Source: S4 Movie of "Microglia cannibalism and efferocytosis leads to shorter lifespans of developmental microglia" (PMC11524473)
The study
The authors use transgenic zebrafish, time-lapse imaging and labelling of individual cells to follow what happens to microglia in the developing brain.

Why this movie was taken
It is a check of the labelling method. Living, anaesthetised Tg(pu1:Eos) larvae, mounted dorsally, express the photoconvertible protein Eos in microglia (pu1 also marks other macrophages). Eos is detected in a 488 nm channel before conversion (called green in the caption, shown cyan in the frames) and in a 561 nm channel after conversion (magenta). In the methods, a 5 ms pulse of 405 nm laser light is aimed at single cells in the midbrain, usually at 4 days post fertilization; the age is not given for this movie. Images are single confocal slices from a spinning disk microscope, described as a time-lapse during the photoconversion process. The time between frames, the moment of the laser pulse and whether the focal plane stays constant are not stated. One panel, both channels overlaid; scale bar 50 µm.

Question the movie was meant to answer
How does Eos signal in each channel behave in the targeted cell and in the rest of the field during the photoconversion procedure?

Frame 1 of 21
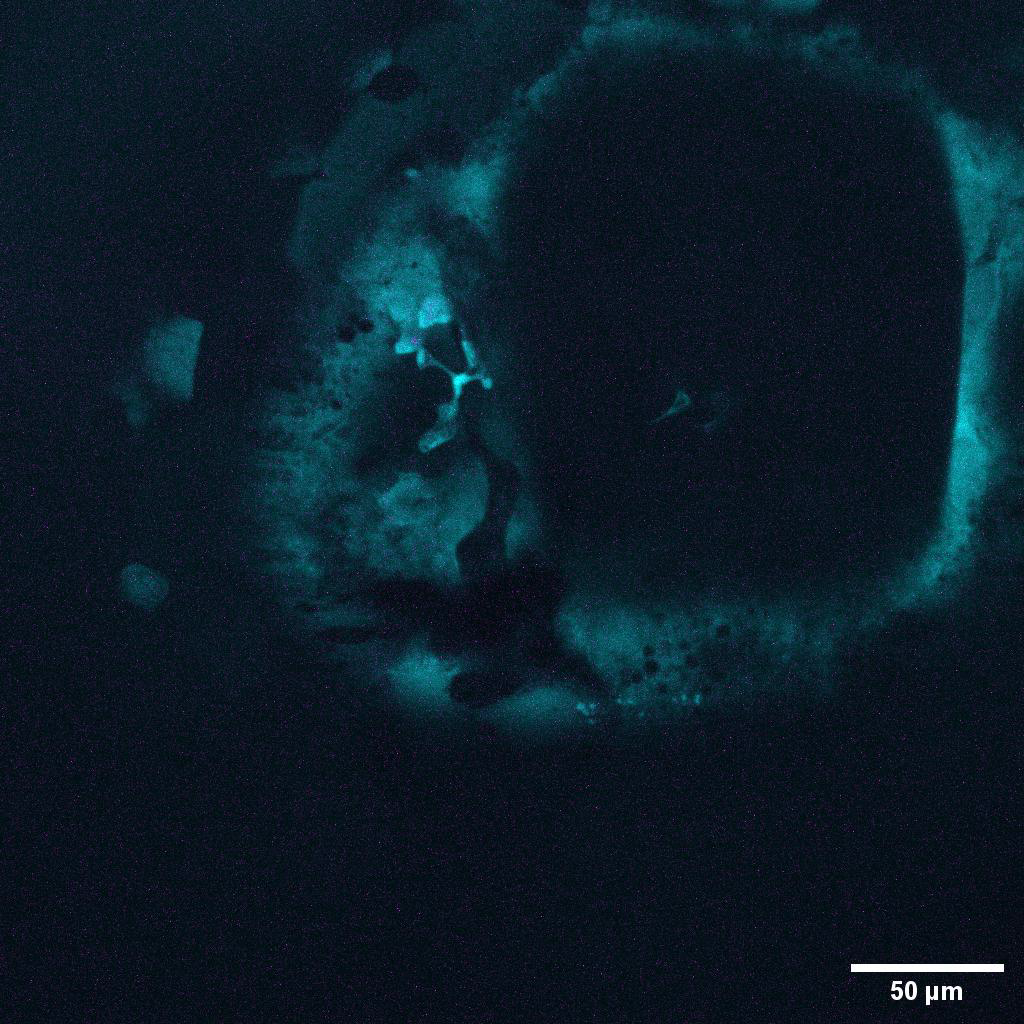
Before any visible conversion, the Eos in this larva's head is in its original form: the 488 nm channel carries nearly all the signal, and the 561 nm channel shows only noise-like speckle and a faint spot beside one branched cell. Microglia are the brain's resident macrophages, extending processes through the neural tissue and engulfing dying cells and debris. The pu1 promoter drives Eos in them and in other macrophages, so the reporter gives lineage and cell shape but not activity.

The large dark territory is probably midbrain tissue. Within it, a small, dim cell body with a tapering process is probably a microglial cell, caught only in part by this single slice. Outside it, a much brighter cell with thin branches and swollen ends lies among diffusely fluorescent tissue; its position suggests a macrophage outside the brain, though shape alone cannot settle that. The diffuse rim may be autofluorescence or reporter expression outside macrophages.

Violet light is known to break the Eos backbone next to its chromophore irreversibly, shifting its emission toward red. A focused 405 nm pulse should therefore mark one cell lastingly, even as that cell makes new unconverted Eos. The test is whether 488 nm signal falls and 561 nm signal rises in the target alone.

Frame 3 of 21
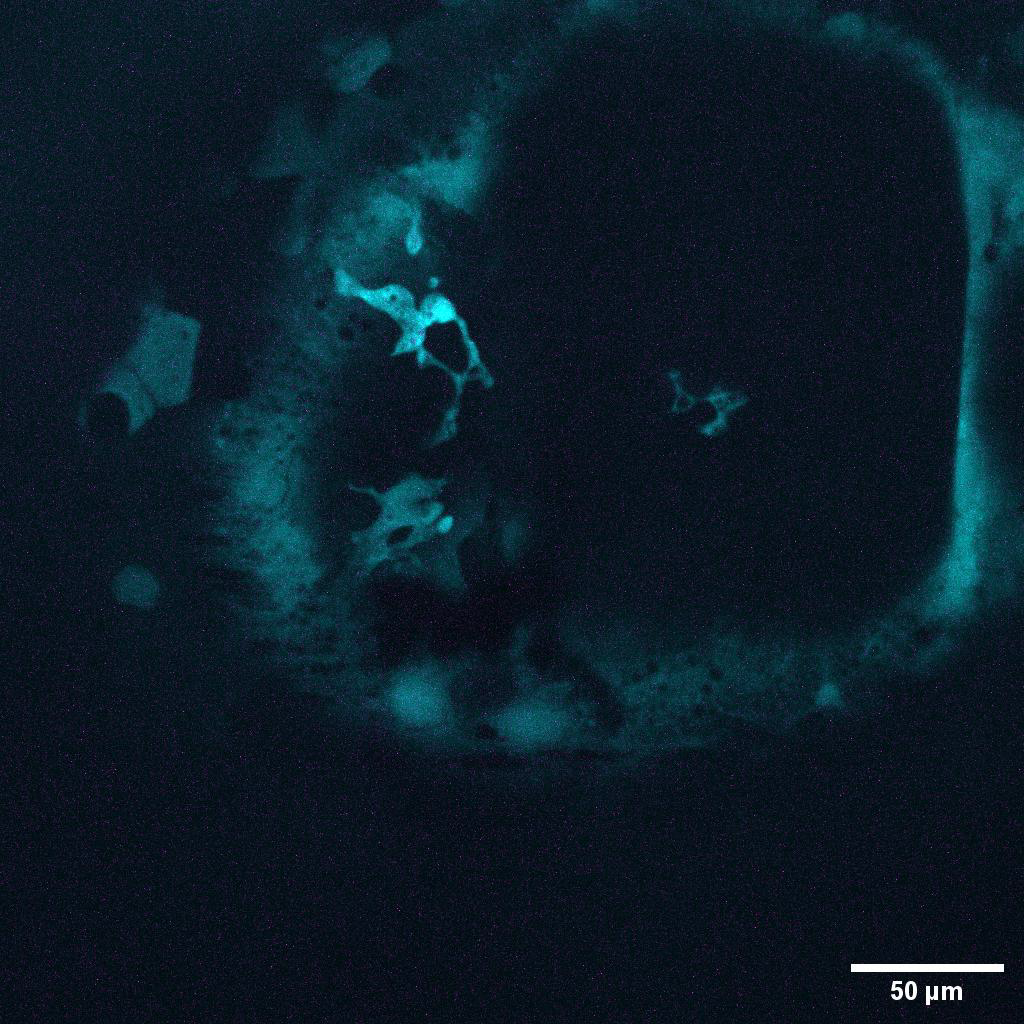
The larva's Eos is still unconverted: 488 nm signal dominates every labelled cell, and the 561 nm channel shows no new cell-shaped signal. The faint 561 nm spot at the bright branched cell is dimmer but still above speckle, even as 488 nm signal there grows. A small source of its own that is slipping out of focus, such as autofluorescent material, fits better than conversion.

Frames 1 and 2 nearly match. Then skin, peripheral tissue and brain all change together, which fits a shift of focal plane better than coordinated cell movement or new Eos synthesis.

The new slice exposes more of the midbrain cell as slender, looping processes joined to a small irregular body. This strengthens its reading as a ramified microglial cell, though a second neighbour is possible. Outside the brain, the bright cell keeps its distinctive loop of processes but now shows a broad body with small dark inclusions, perhaps vacuoles. A second branched cell lies nearby. Flat polygonal cells sharing straight borders are probably skin epithelium, so some 488 nm signal comes from outside macrophages.

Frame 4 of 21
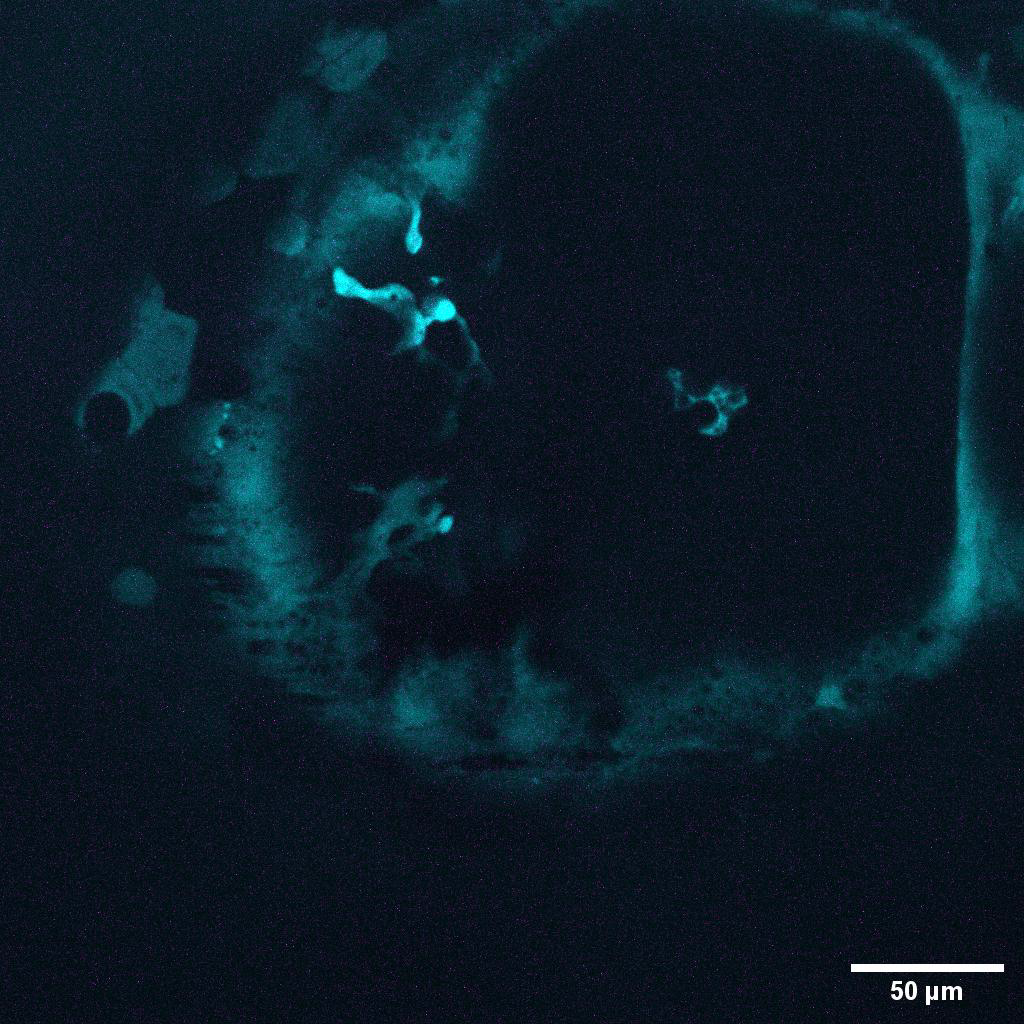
The Eos remains unconverted in every labelled cell. Where the bright peripheral cell loses 488 nm signal, along the lower part of its process loop, no 561 nm signal replaces it, so this is not conversion. Its outer end brightens meanwhile, and skin and deeper tissue change too, which again fits a shifting focal plane: the loop has probably left the slice rather than been retracted.

The midbrain cell, the likely microglia, is now better resolved. Its branches curve around a dark, rounded space about 8 µm across, and its body is broken up by small dark pockets. Microglia elsewhere form such cups and vacuoles when engulfing dying neurons (PMC9674339), so this may be phagocytosis, but processes merely skirting unlabelled neurons would look the same.

In the skin, labelled cells now nearly encircle a round, unlabelled structure, perhaps a sensory organ or a non-expressing cell.

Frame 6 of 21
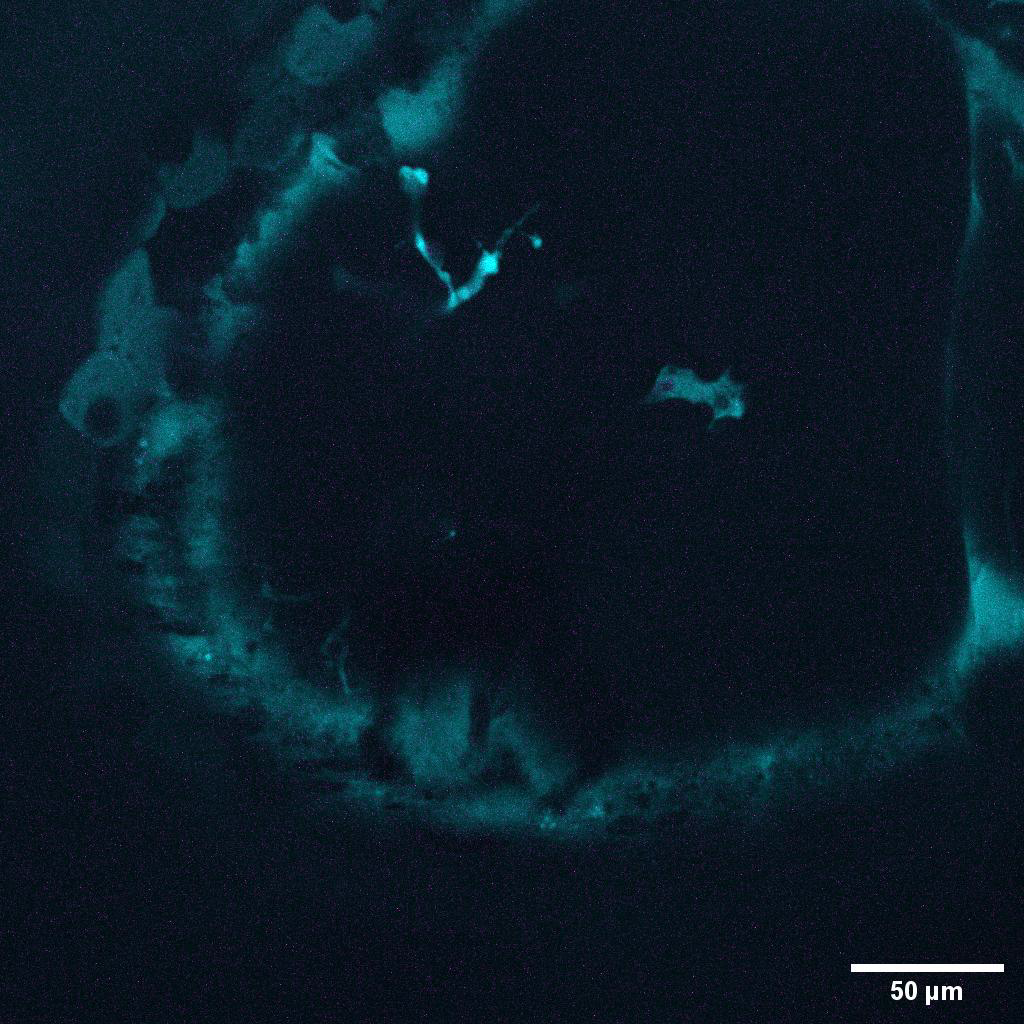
The larva's Eos is still unconverted: 488 nm signal dominates both bright branched cells. A faint 561 nm tint sits in a dark pocket at one end of the midbrain cell in frames 5 and 6, and along a process of the other cell. It is weak but clears the speckle, and the midbrain pocket holds little 488 nm signal, so simple bleed-through does not explain it. Appearing in both cells, it is not evidence of targeted conversion. Autofluorescent engulfed material is plausible: microglial lysosomes in young adult mice fluoresce under 561 nm light (PMC10624656).

The slice moves a little between frames 4 and 5, then further by frame 6, where skin, rim and labelled cells change together and the brain is wider. The midbrain cell now shows a broad, continuous body about 30 µm long, with short points and small dark pockets. Its cup is no longer visible, which does not show that engulfment finished.

The bright cell I placed outside the brain now shows beaded, V-shaped processes well inside the dark territory. The bend lies where its rounded lobe was in frame 5, and the outer arm continues a nearby stalk, so this is probably the same cell, though two touching cells are possible. It may also be a microglial cell. The second branched cell has left the slice except for a speck.

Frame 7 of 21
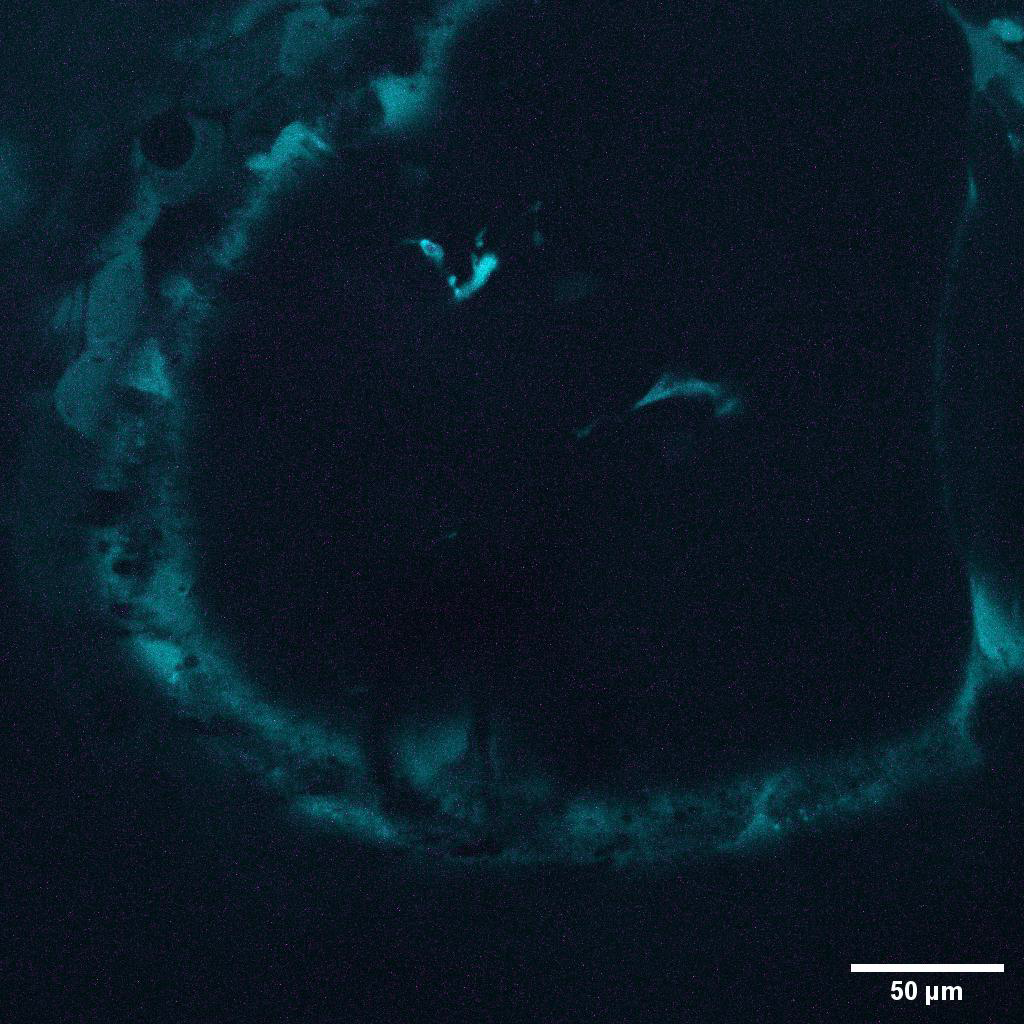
The larva's Eos is still unconverted: both branched cells lose part of their 488 nm outline without gaining a cell-shaped 561 nm signal. Along one side of the brain the rim moves outward by about 10–15 µm while skin cells and fine processes change together, so the slice has probably moved again in the same direction, to a still wider level of the brain.

The likely midbrain microglia now appears as a thin arch about 30 µm long, with a faint process reaching roughly 20 µm beyond it. Its broad body has probably left the slice rather than thinned, and these successive sections suggest a cell spread in three dimensions among unlabelled neurons.

The V-shaped cell keeps its bend but loses its outer lobe. On one arm, Eos rings a small pocket with a weak 561 nm tint, near where I saw tint in frame 6. That recurrence modestly favours autofluorescent contents, perhaps a phagosome, over noise, though bleed-through or slight background conversion remains possible.

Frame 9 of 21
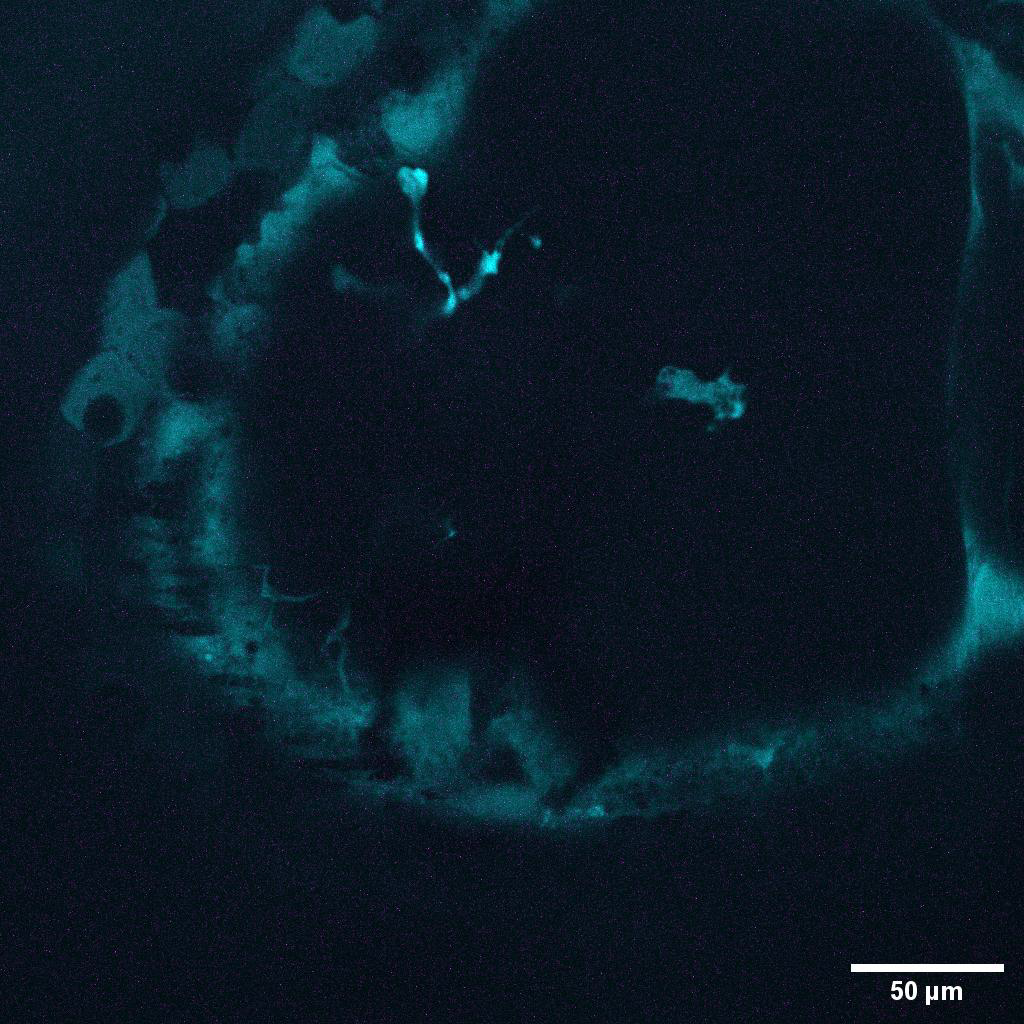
The larva's Eos is still unconverted: the labelled cells reappear in 488 nm signal, with no spread of 561 nm signal through any cell. The faint 561 nm tint in a pocket of the likely midbrain microglia is clear in frame 8 and about half as strong in frame 9. It sits where I saw it in frame 6 and follows the changing slice, so it more probably comes from autofluorescent vacuole contents than from converted Eos, which would mix into the cytoplasm.

The brain's rim now lies up to about 15 µm further inward while the skin cells change with it, so the slice has probably moved back to a narrower level, close to that of frame 6. Both main cells regain nearly the outlines they had there, which supports refocusing over remodelling. The V-shaped cell's outer lobe returns, faintly at first, now joined to the bend by a beaded process about 40 µm long. The midbrain cell again shows a broad, compact body riddled with dark pockets, consistent with vacuoles of a phagocyte, though no engulfment is seen.

Slender branched processes also appear along the brain margin, probably parts of further macrophages or microglia.

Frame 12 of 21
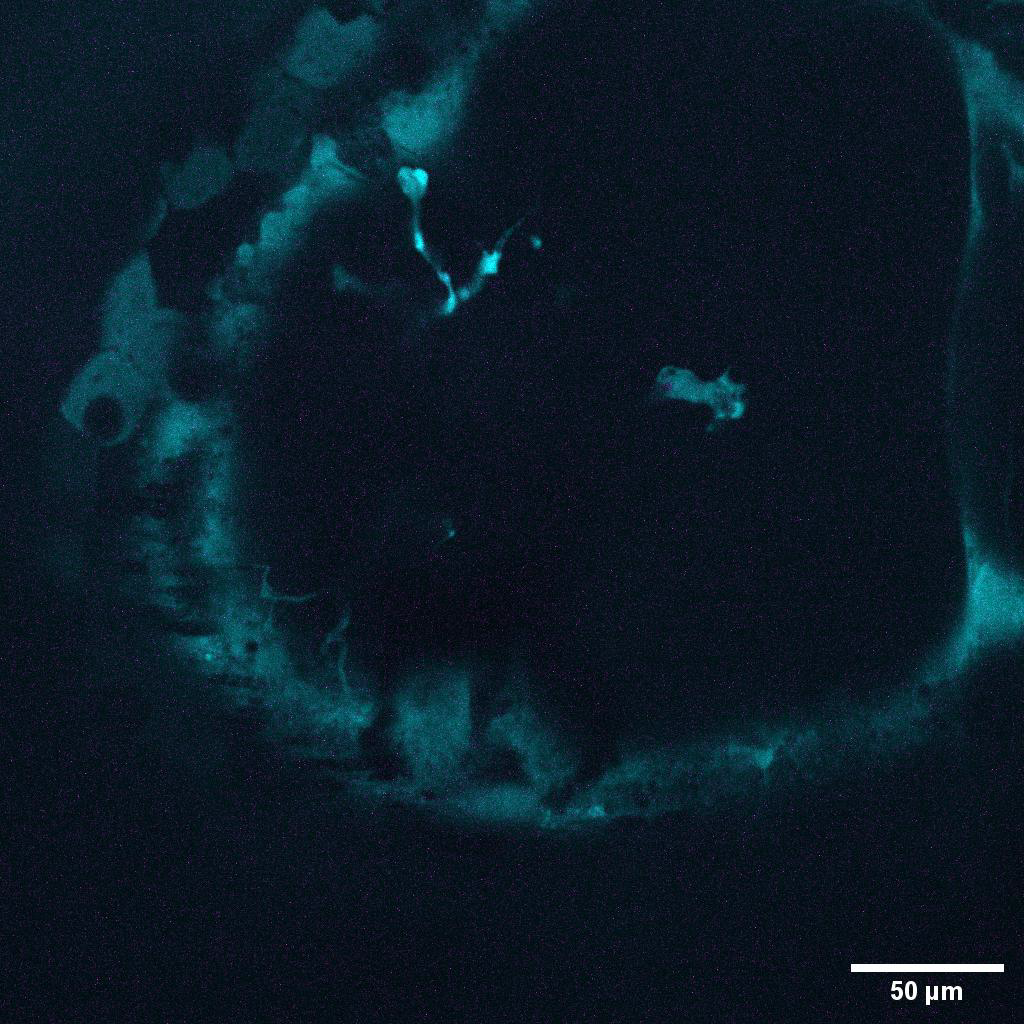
The larva's Eos remains unconverted, and the labelled cells hold almost still across these four frames. The V-shaped cell keeps its lobe, beaded process and bend, the likely midbrain microglia keeps its pocketed body and short points, and the slender processes at the brain margin stay in place. Neither main cell loses clear 488 nm signal. The 561 nm tint strengthens again in the same pocket of the midbrain cell from frame 10 to 12, which fits a small fixed source, perhaps autofluorescent phagosome contents, whereas converted Eos should spread.

With the skin and brain rim also steady, the slice has probably settled at one depth. This stillness strengthens the view that the earlier shape changes came from refocusing. In other larval zebrafish, microglial branches extend about 6 µm per minute and fine filopodia about 12 (PMC9674339), so these frames probably span well under a minute, though the interval is not given.

The steady signal also makes a useful baseline: imaging alone causes no obvious conversion or bleaching here, so a later drop in 488 nm signal paired with a 561 nm rise at this level could be attributed to the 405 nm pulse more confidently.

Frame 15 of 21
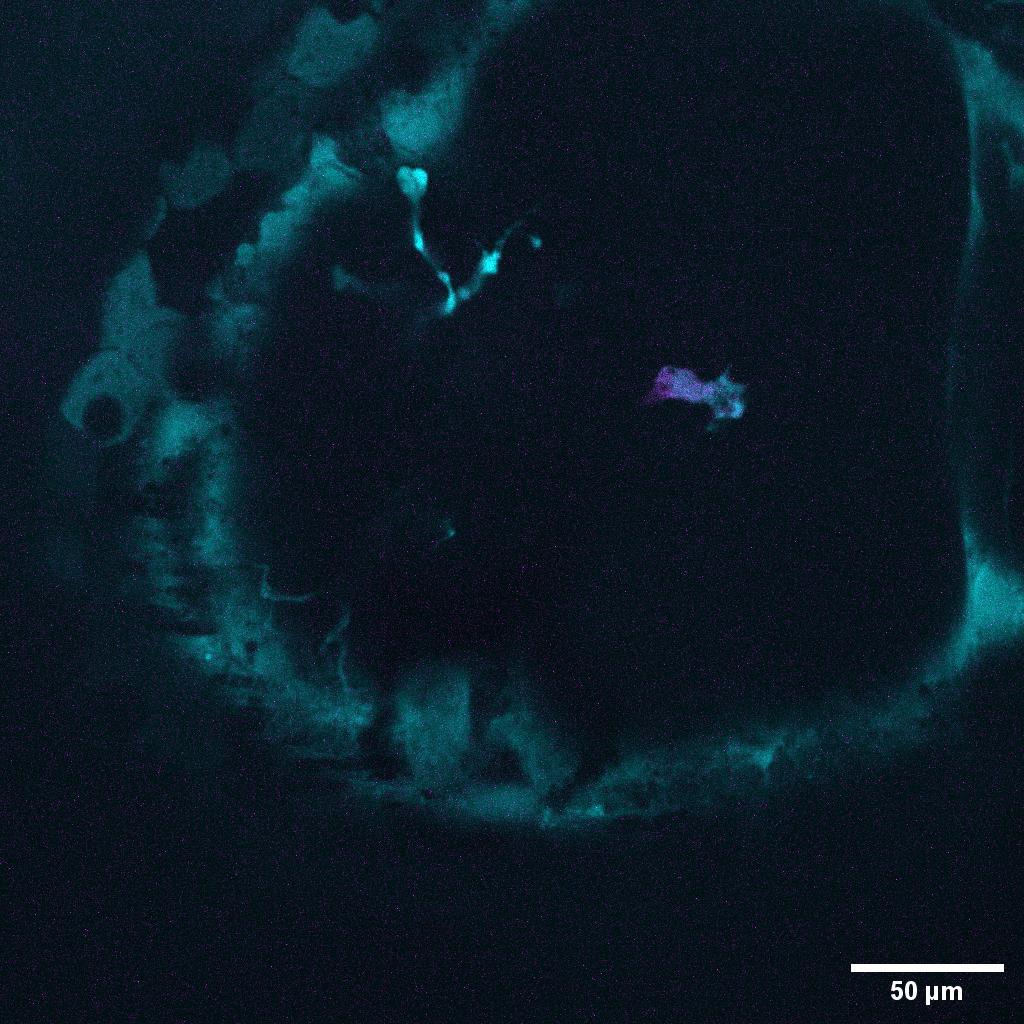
The likely midbrain microglia has now been photoconverted: at frame 14, 561 nm Eos signal appears abruptly throughout one end of its body, strongest at the tapering tip, where 488 nm signal is weak. The pulse therefore probably fell between frames 13 and 14, with its focus near that end.

By frame 15, the 561 nm signal reaches further into the pocketed opposite end, and the gradient softens. Converted Eos is probably diffusing through shared cytoplasm and mixing with unconverted protein, though further pulses could contribute. This spread favours one continuous cell, weakening my earlier idea of a second neighbour. Persistent 488 nm signal, clearest in the pocketed end, indicates that conversion is incomplete.

The V-shaped cell, about 60 µm away, is brighter in 488 nm yet gains no 561 nm signal, and neither do skin or rim, so conversion is confined to the target. The target's outline hardly changes, showing no immediate retraction or rounding, though two frames cannot exclude later damage.

